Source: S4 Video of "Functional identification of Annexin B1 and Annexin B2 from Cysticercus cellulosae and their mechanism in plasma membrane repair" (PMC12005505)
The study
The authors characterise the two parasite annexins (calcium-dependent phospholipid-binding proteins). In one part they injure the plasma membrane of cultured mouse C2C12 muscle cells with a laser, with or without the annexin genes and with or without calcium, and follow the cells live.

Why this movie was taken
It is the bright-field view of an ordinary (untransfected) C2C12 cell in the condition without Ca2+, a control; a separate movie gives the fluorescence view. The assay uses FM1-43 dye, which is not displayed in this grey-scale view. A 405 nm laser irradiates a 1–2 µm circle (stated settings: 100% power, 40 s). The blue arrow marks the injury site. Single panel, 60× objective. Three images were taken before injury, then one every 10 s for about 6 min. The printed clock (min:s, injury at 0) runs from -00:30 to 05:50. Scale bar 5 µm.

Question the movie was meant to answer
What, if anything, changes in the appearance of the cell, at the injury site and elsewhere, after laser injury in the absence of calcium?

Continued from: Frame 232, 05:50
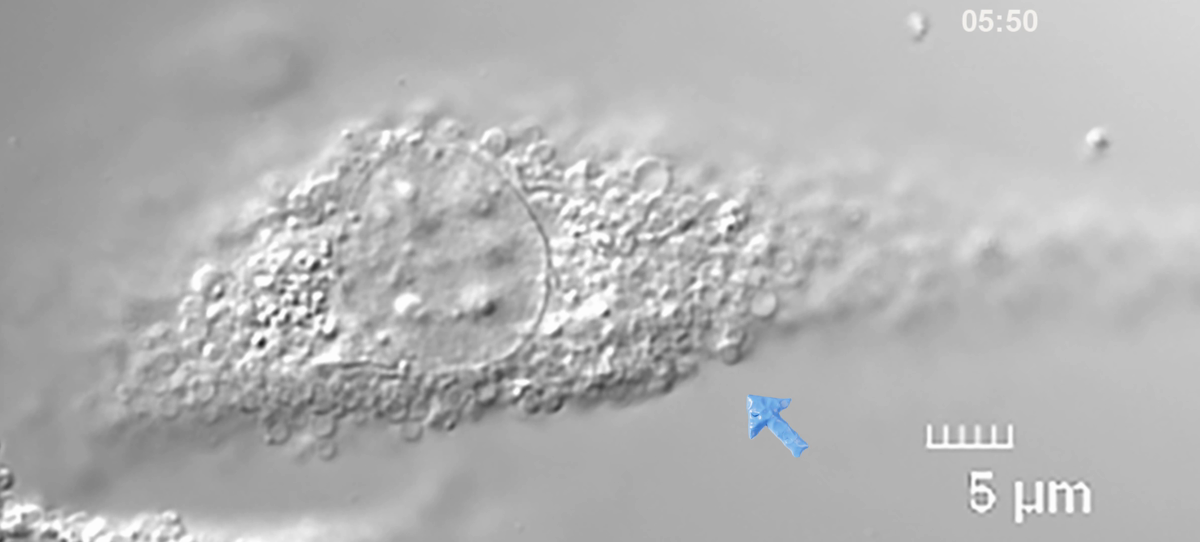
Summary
In C2C12 cells with calcium outside, a membrane tear would normally admit Ca2+, recruit annexins and drive vesicle fusion or shedding. This untransfected myoblast was wounded without that trigger. From -00:30 to -00:10 it was elongated and attached, with crowded granules and blebs already along its margin. At 00:00 the targeted edge had lost a refractile body and gained a 1–2 µm notch, and the vesicles and granules within about 6 µm of it had been displaced, far more than before or afterwards. The notch persisted to 05:50 without a visible cap.

Slower changes followed. A ringed bleb formed from the vesicle cluster on the process-side rim, recognisable by 01:40 and about 1.2 µm across by 02:30. Round bodies near the wounded end looked larger, while a bleb below the nucleus did not. The cytoplasm at the wounded end drew about 0.4 µm toward the nucleus; the nuclear edge's own smaller shift was largely drift shared with the neighbouring cell. The nucleus gained a smoother, more complete outline without its internal bodies spreading. The cell neither collapsed nor visibly rebuilt its edge.

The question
The movie answers the question partly. At the injury site, the lasting change is a small notch, present from 00:00 to 05:50, with displaced cytoplasm behind it and a later bleb at its rim. No structural repair response is visible. Elsewhere, some vesicles look larger and the nucleus is more fully outlined, but focus may contribute and only three images precede the laser.

Bright-field cannot show whether the membrane stayed open. The paper's companion fluorescence view of the same cell does bear on this: FM1-43 labelling, reduced just after the pulse, reappears at the notch by 00:10, spreads along the margin to the opposite end within about three minutes, and is still slowly rising at the end. That indicates lasting dye entry and no complete early seal. In the companion calcium-containing cell, the dye-labelled area stays several times smaller, although it too keeps rising. That cell also pushes out rounded blebs several micrometres across, away from its wound, within a minute or two, which this cell does not. These are single cells with different shapes and possibly different wounds, so the contrast fits a role for calcium but does not prove one. Other work finds that wounds are not repaired when Ca2+ is absent from the medium (PMC9970828).

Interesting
1. The nucleus looks rounder and more completely outlined between 00:50 and 05:50, but its internal bodies end about 5% closer together and the edge facing the wound does not move outward. I am confident of the changed appearance and doubt even swelling; clearing of overlying cytoplasm or focus is likelier. Confocal stacks with a nuclear-envelope marker, in wounded and unwounded cells, would test this.

2. A round body at the process base looks larger, from about 1.1 µm at 00:10 to 1.4 µm by 03:50, and one on the upper margin also enlarges, while a bleb below the nucleus keeps its size. In the companion view both enlarging bodies carry FM1-43 on their rims. Osmotic swelling of compartments or blebs near the leak would fit. Confidence is moderate, because focus changes and the sizes before injury are blurred. Endosome, lysosome and plasma-membrane markers, with osmotic buffering and calcium-free unwounded controls, would separate these.

3. Injury without outside calcium moved the cytoplasm between wound and nucleus at once, then left it almost still apart from a slow drawing-in. This suggests passive recoil or heating rather than a Ca2+-driven contraction. I am confident of the displacement, not of its cause. Fast imaging through the pulse with an actin marker, with and without myosin inhibition and with internal Ca2+ stores buffered, would test this.

